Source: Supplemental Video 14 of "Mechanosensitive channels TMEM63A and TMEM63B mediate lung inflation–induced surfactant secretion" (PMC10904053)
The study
The authors ask how alveolar type 2 (AT2) epithelial cells, which make and secrete surfactant, sense lung stretch. They study mice lacking the ion channels TMEM63A and TMEM63B in chosen lung cells, using calcium imaging in whole lungs removed from the animal, among other methods.

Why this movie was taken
It shows one lung lobe from a Sftpc-63ab mouse (tamoxifen-inducible deletion of Tmem63a and Tmem63b in AT2 cells), labelled as a collapsed lobe. A virus delivered through the trachea carries Cre-dependent jGCaMP7s-mCherry, intended for expression in AT2 cells. Green is jGCaMP7s, a calcium sensor that brightens when calcium rises; the mCherry reference is not shown. Single panel, widefield fluorescence on an inverted microscope, filmed after mechanical ventilation (1 Hz) through a tracheal catheter. The same virus was given to control Sftpc-CreERT2 mice, filmed separately. Playback is labelled 10x speed; frame interval, tidal volume, ventilation time and scale are not stated for this movie.

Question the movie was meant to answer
What does the calcium signal in AT2 cells of this lobe do after ventilation, if anything, and where?

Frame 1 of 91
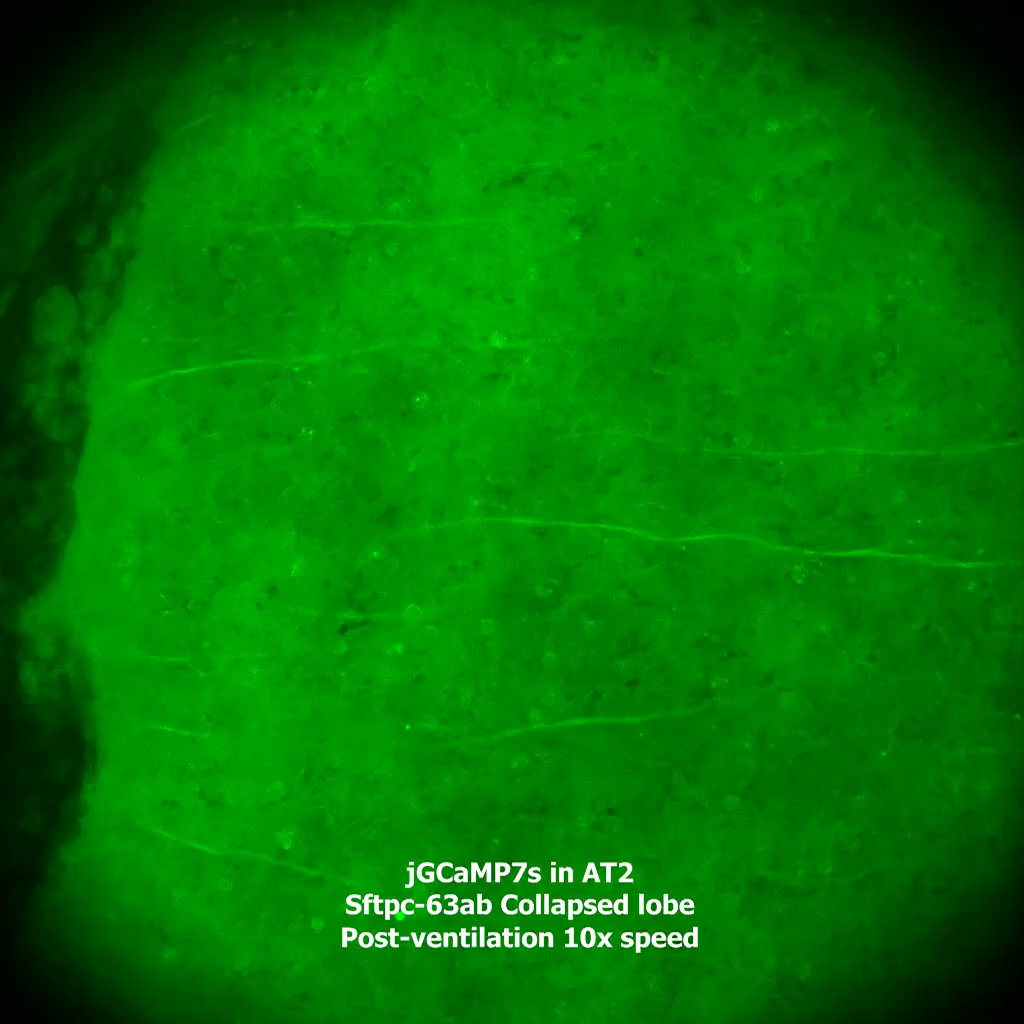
Surfactant supply in the lung depends on AT2 cells, cuboidal cells set among the thin AT1 cells that line the alveoli. They store surfactant in lamellar bodies and secrete it to lower surface tension, so alveoli do not collapse at low volume. From other work, inflation stretches the epithelium and raises calcium in AT2 cells, which promotes lamellar body fusion with the plasma membrane. TMEM63A and TMEM63B are candidate stretch sensors, and here AT2 cells should lack both, so the test is whether they still produce calcium signals after ventilation.

The lobe appears poorly aerated: its parenchyma forms a nearly continuous sheet up to the lobe margin, without a clear honeycomb of open airspaces, consistent with the collapsed label. Scattered small, round or grainy spots stand above the haze and are probably jGCaMP7s-expressing AT2 cells or small clusters, though without the mCherry reference some could be autofluorescent macrophages. The diffuse glow probably mixes tissue autofluorescence with out-of-focus sensor light, so it cannot be read as high calcium. The long, thin strands are probably autofluorescent elastin or collagen fibres at the pleural surface, rather than AT2 cells. One frame gives only a starting level; calcium activity would appear as individual spots brightening and fading.

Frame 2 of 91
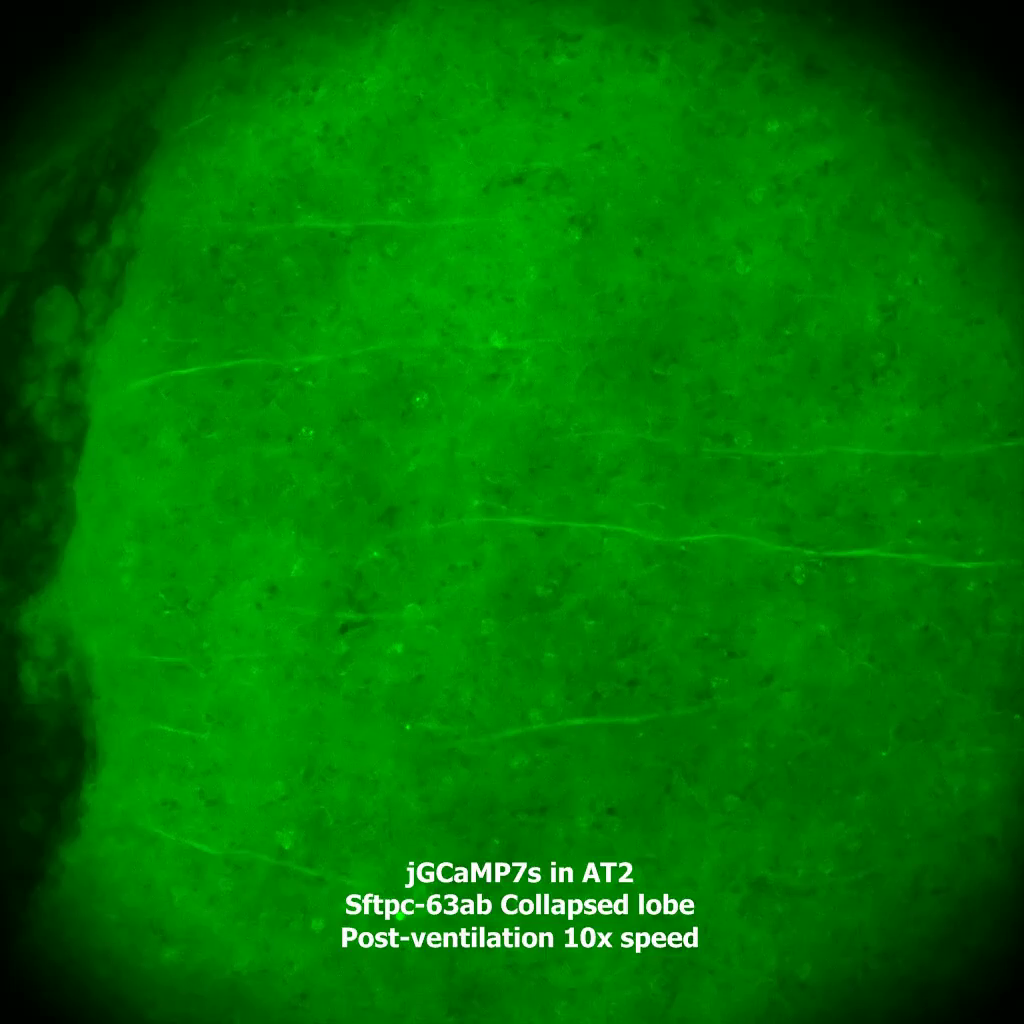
The presumed AT2 cells show no calcium event over this interval: the same round and grainy spots persist at the lobe margin and deeper in the parenchyma, and none brightens or fades against its neighbours. The whole lobe dims together by about 3%, haze and tissue without distinct cells included. A shift shared that evenly more likely comes from bleaching, lamp output or video encoding than from AT2 cells lowering their calcium in unison.

The tissue also holds its shape, with the pleural fibres and lobe edge in place, so no fresh stretch is visible. That fits a lobe at rest after ventilation. Quiet cells are what loss of TMEM63A and TMEM63B would predict, but one frame step is too short to separate a lost response from the gap between sparse transients, and a collapsed lobe may have received little stretch in the first place.

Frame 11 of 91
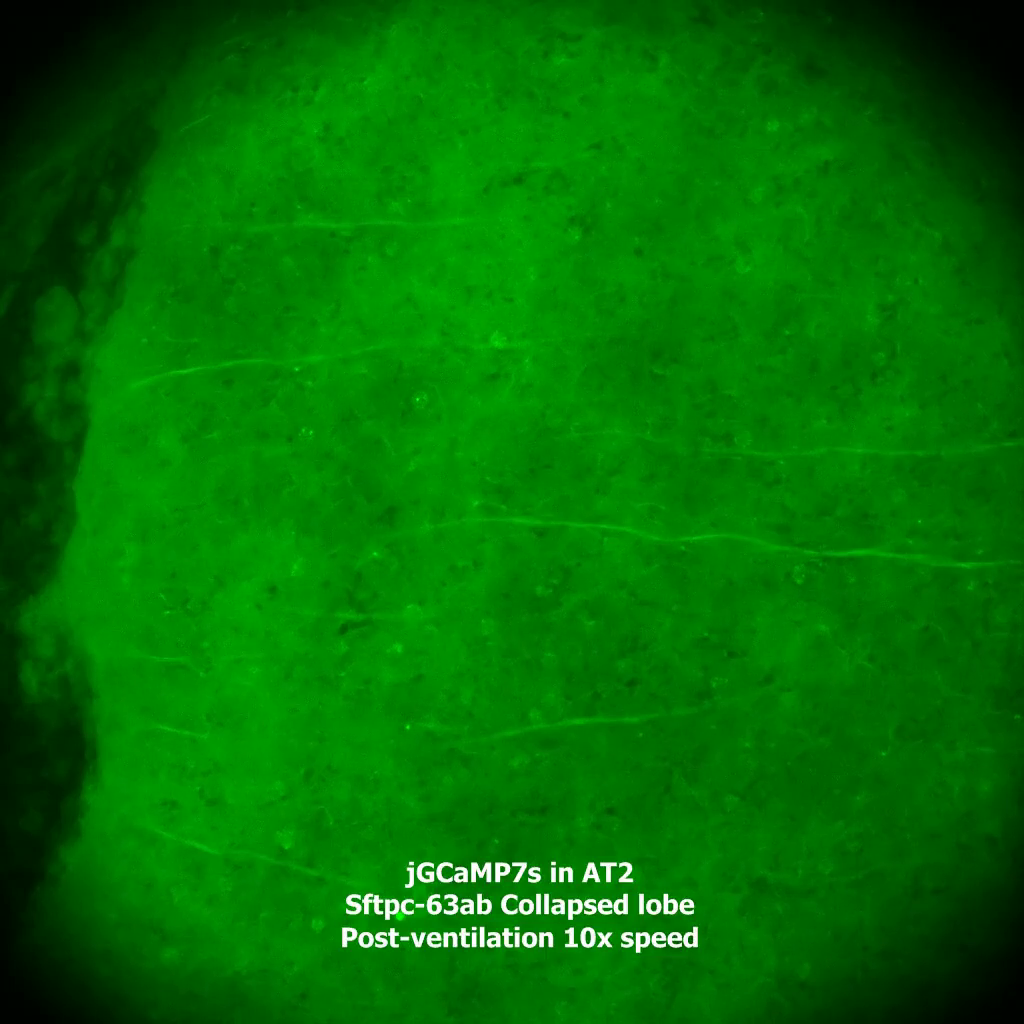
The presumed AT2 cells stay quiet: no spot flares, fades or passes a signal to its neighbours, either at the lobe margin or deeper in the parenchyma. jGCaMP7s reports calcium with a slow decay, so a large transient would probably linger long enough to be caught, though the unstated frame interval keeps this from being certain. The slight, shared dimming continues across tissue and haze alike, which still fits bleaching or lamp drift better than falling calcium.

Several rounded cells hold the same bright internal grains throughout. Cytosolic calcium would be expected to fill a cell more evenly and fluctuate, so some of these may be macrophages with autofluorescent lysosomes rather than AT2 cells.

The pleural fibres and lobe edge keep their positions, so the lobe is neither reinflating nor shrinking noticeably. The longer silence agrees with loss of TMEM63A/B, but dead or poorly expressing cells, or little stretch reaching collapsed alveoli, would look the same.

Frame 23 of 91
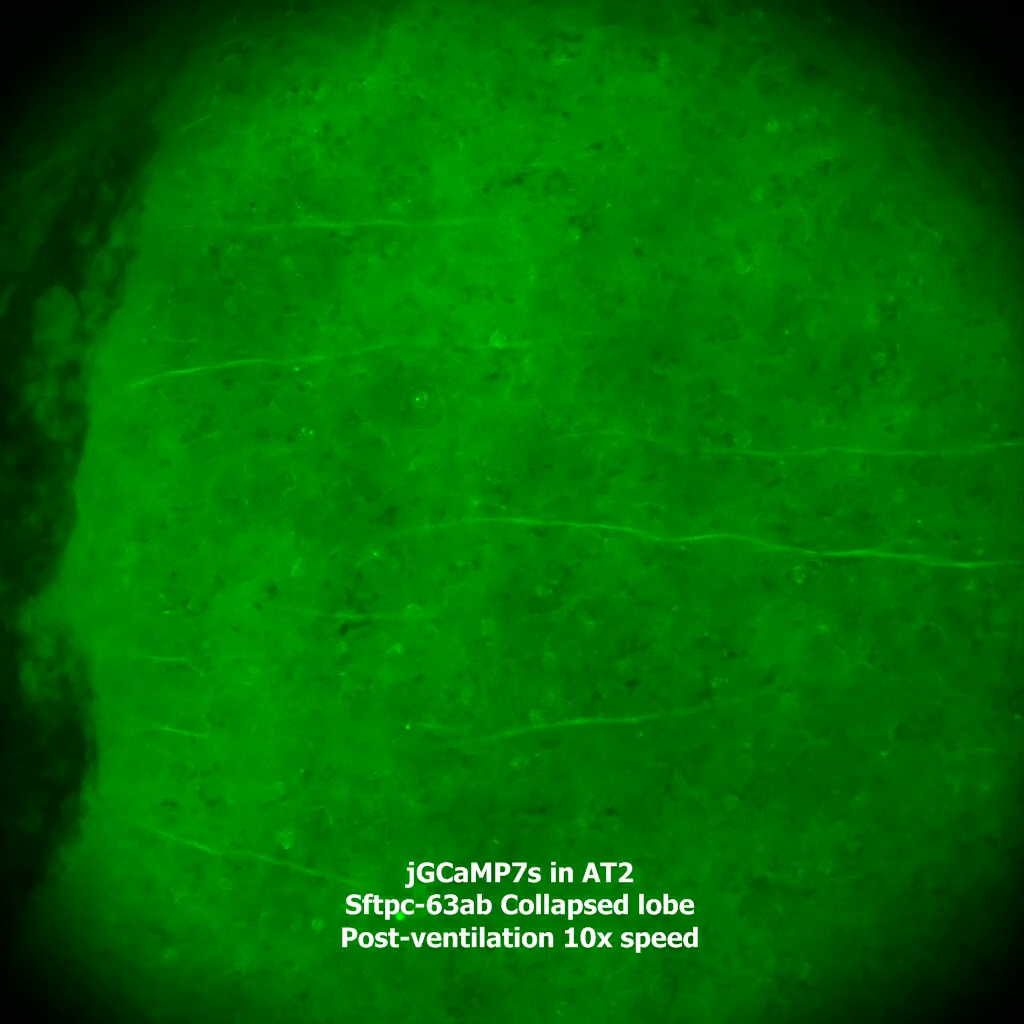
The presumed AT2 cells remain quiet: the spots near the lobe margin and those deeper in the parenchyma keep their places and relative brightness, and none shows a transient or a slow, sustained rise. The small loss of signal is again shared with the surrounding haze, so it says nothing specific about AT2 calcium.

The silence also bears on signalling between cells. In other lung preparations, inflation starts calcium oscillations in AT1 cells that can spread to AT2 cells through connexin 43 gap junctions. The deletion here targets AT2 cells, so neighbouring AT1 cells should keep their channels, yet no relayed wave appears in the labelled cells. AT1 calcium itself cannot be judged, because these cells are not meant to carry the sensor.

The pleural fibres and lobe edge also hold still, so the alveoli receive no visible new stretch. Missing channels and too little inflation during ventilation are both possible reasons for the lack of response, and this movie alone cannot weigh them.

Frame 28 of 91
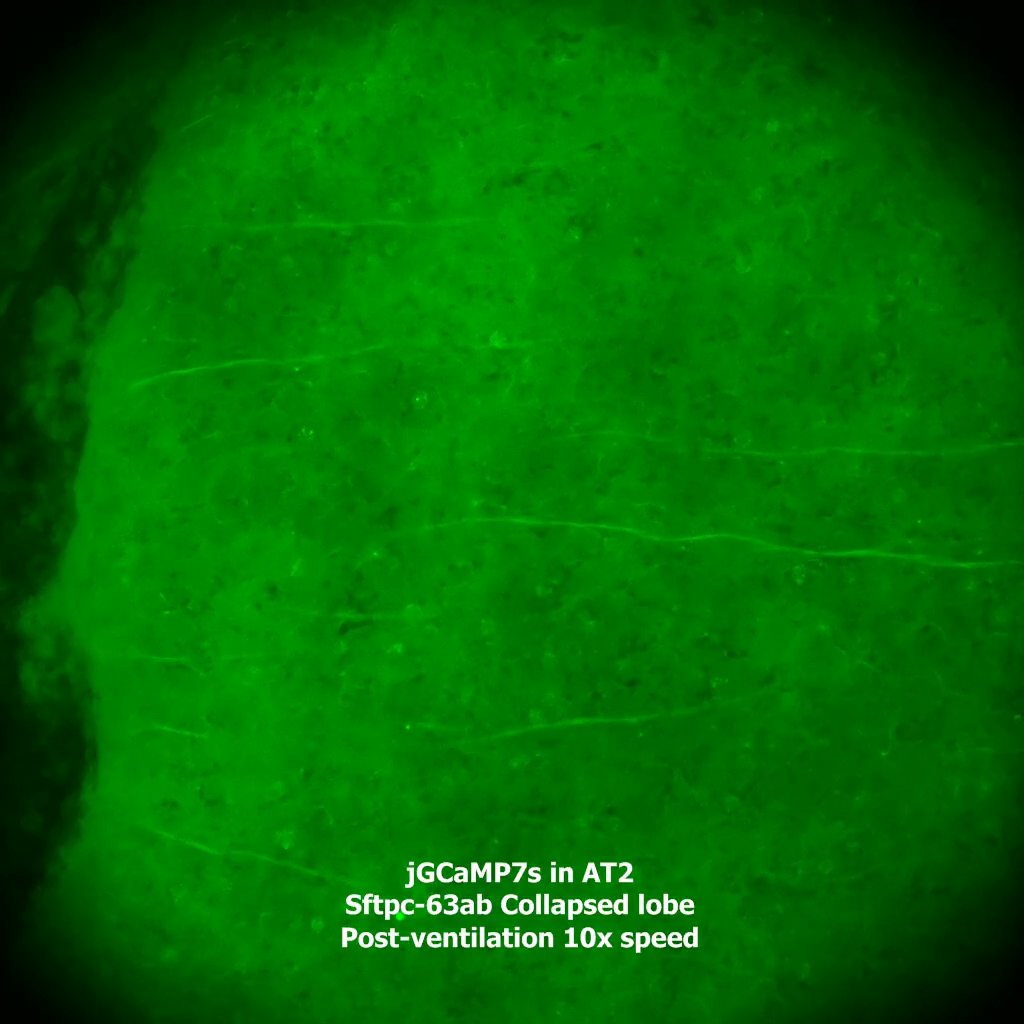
The presumed AT2 cells again show no calcium response. Followed through every recorded frame of this interval, the round and grainy spots near the lobe margin and in the deeper parenchyma keep their brightness relative to the surrounding tissue, so no large transient longer than the frame spacing has been missed here.

The spots also do not brighten gradually, which argues against widespread calcium overload. Badly stretch-injured cells with leaky membranes would probably first fill with calcium and then lose the sensor, and neither stage is visible. The labelled cells are more likely holding a steady resting level, with pumps balancing leak, although cells that had already died or sources of autofluorescence would look just as constant.

The lobe edge and pleural fibres stay in place, so no new stretch tests the cells.

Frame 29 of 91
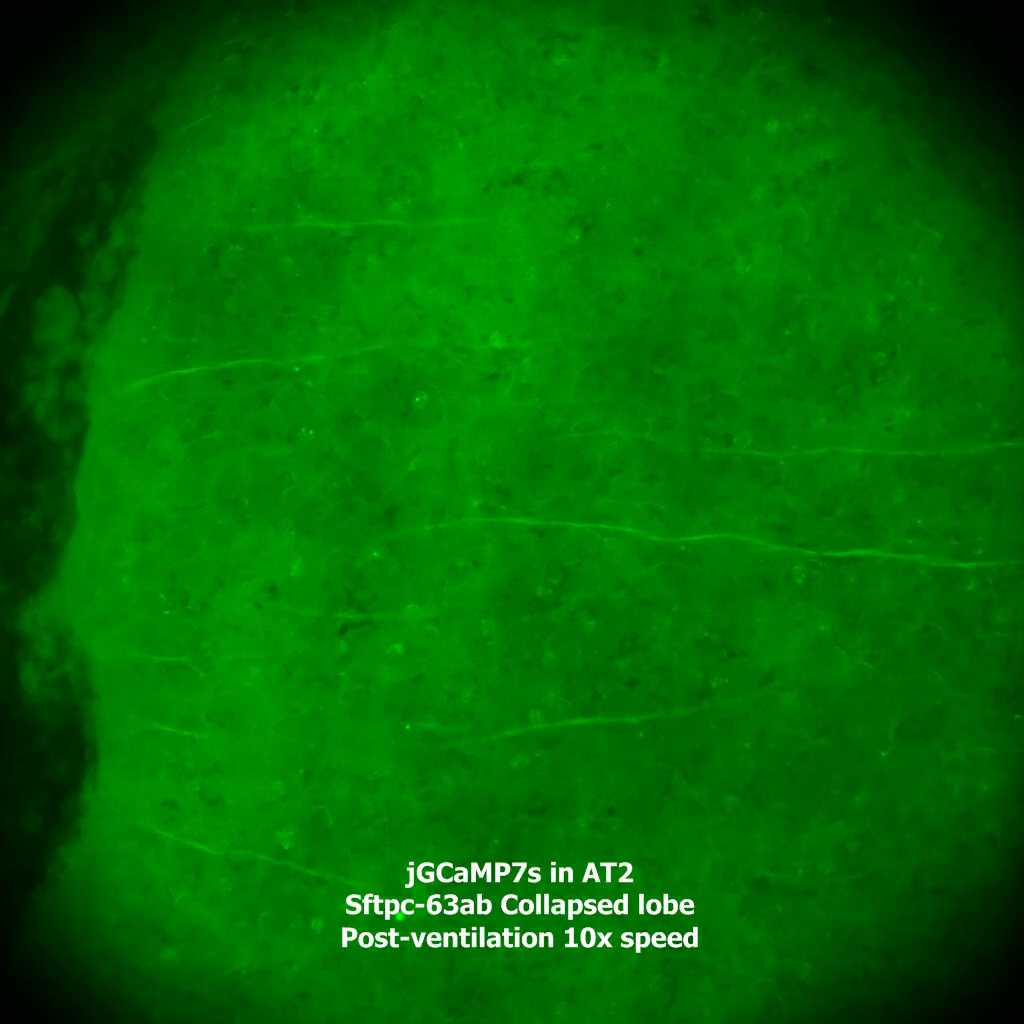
The presumed AT2 cells do not visibly change their calcium over this single frame step. The grainy cells inside the lobe margin and the rounder spots deeper in the parenchyma keep their positions and their contrast against the tissue around them.

The lobe dims by just under 1%, as much deep in the parenchyma as near the margin, and the haze loses signal along with the cells and fibres. A fall in AT2 calcium should lower the signal of individual cells relative to their surroundings, so this shared step probably comes from illumination, bleaching or video encoding. The lobe edge and pleural fibres stay in place, so there is no sign of new stretch or recoil. The step extends the quiet baseline but adds little evidence on whether TMEM63A/B loss causes it.

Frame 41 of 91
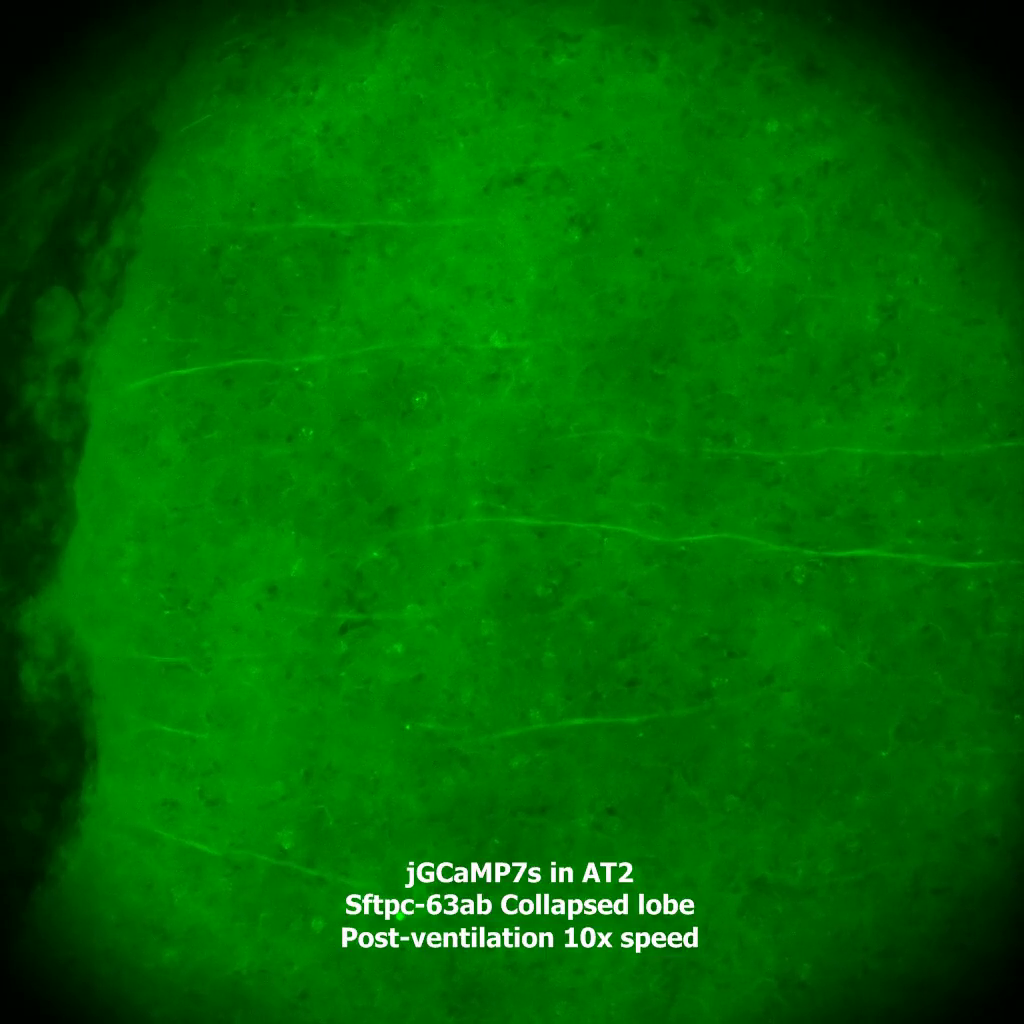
The presumed AT2 cells pass another stretch of the recording without a calcium response: the round and grainy spots inside the lobe margin and deeper in the parenchyma keep their positions and contrast, and none flares or builds up slowly. The slight further loss of signal is again shared by cells, fibres and haze, so it does not indicate falling AT2 calcium.

The quiet also bears on ATP signalling. From other work, stretched AT1 cells release ATP through P2X7 receptors, and it raises AT2 calcium through P2Y2 receptors and store release (PMC5979391, PMC3792447). That supply from neighbours should survive an AT2 deletion. AT2 cells have also been proposed to release their own ATP from lamellar bodies through TMEM63A/B activity (PMC10904035), and that supply should be lost here. No response is visible, so probably little ATP is reaching the cells, any signal came before filming, or the labelled cells cannot respond. A stimulus such as added ATP would test the last possibility. Small calcium entry around fusing lamellar bodies could escape widefield imaging, so the silence does not exclude secretion.

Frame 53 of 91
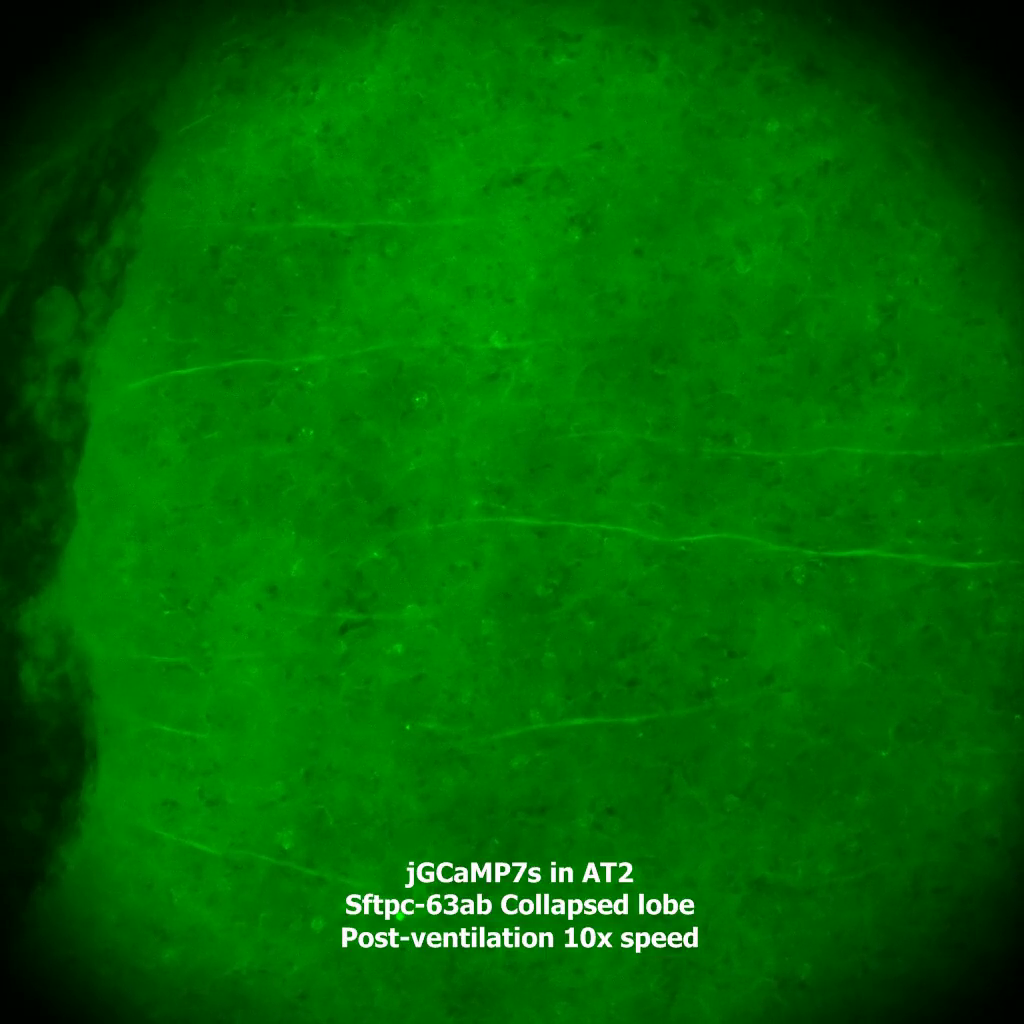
The presumed AT2 cells still show no calcium response: the grainy cells just inside the lobe margin and the rounder spots deeper in the parenchyma keep their contrast against the surrounding tissue, with no flare, oscillation or slow rise. The slight loss of signal is again shared by cells, fibres and haze, so it gives no evidence of falling AT2 calcium.

Collapse may itself help keep these cells quiet. In other work, membrane tension opens TMEM63A and TMEM63B, and in AT2 cells they have been placed on the lamellar body membrane, where they may set off ATP release rather than act as a simple calcium gate at the cell surface (PMC10904035). In airless alveoli the walls are probably folded and little strain would reach the AT2 cells or their lamellar bodies, so even intact channels might stay mostly closed once ventilation has ended. The unmoving lobe edge and pleural fibres give no sign of reinflation that would restore tension. The continued quiet is therefore compatible with channel loss but not specific to it; a collapsed control lobe would be the closest comparison.

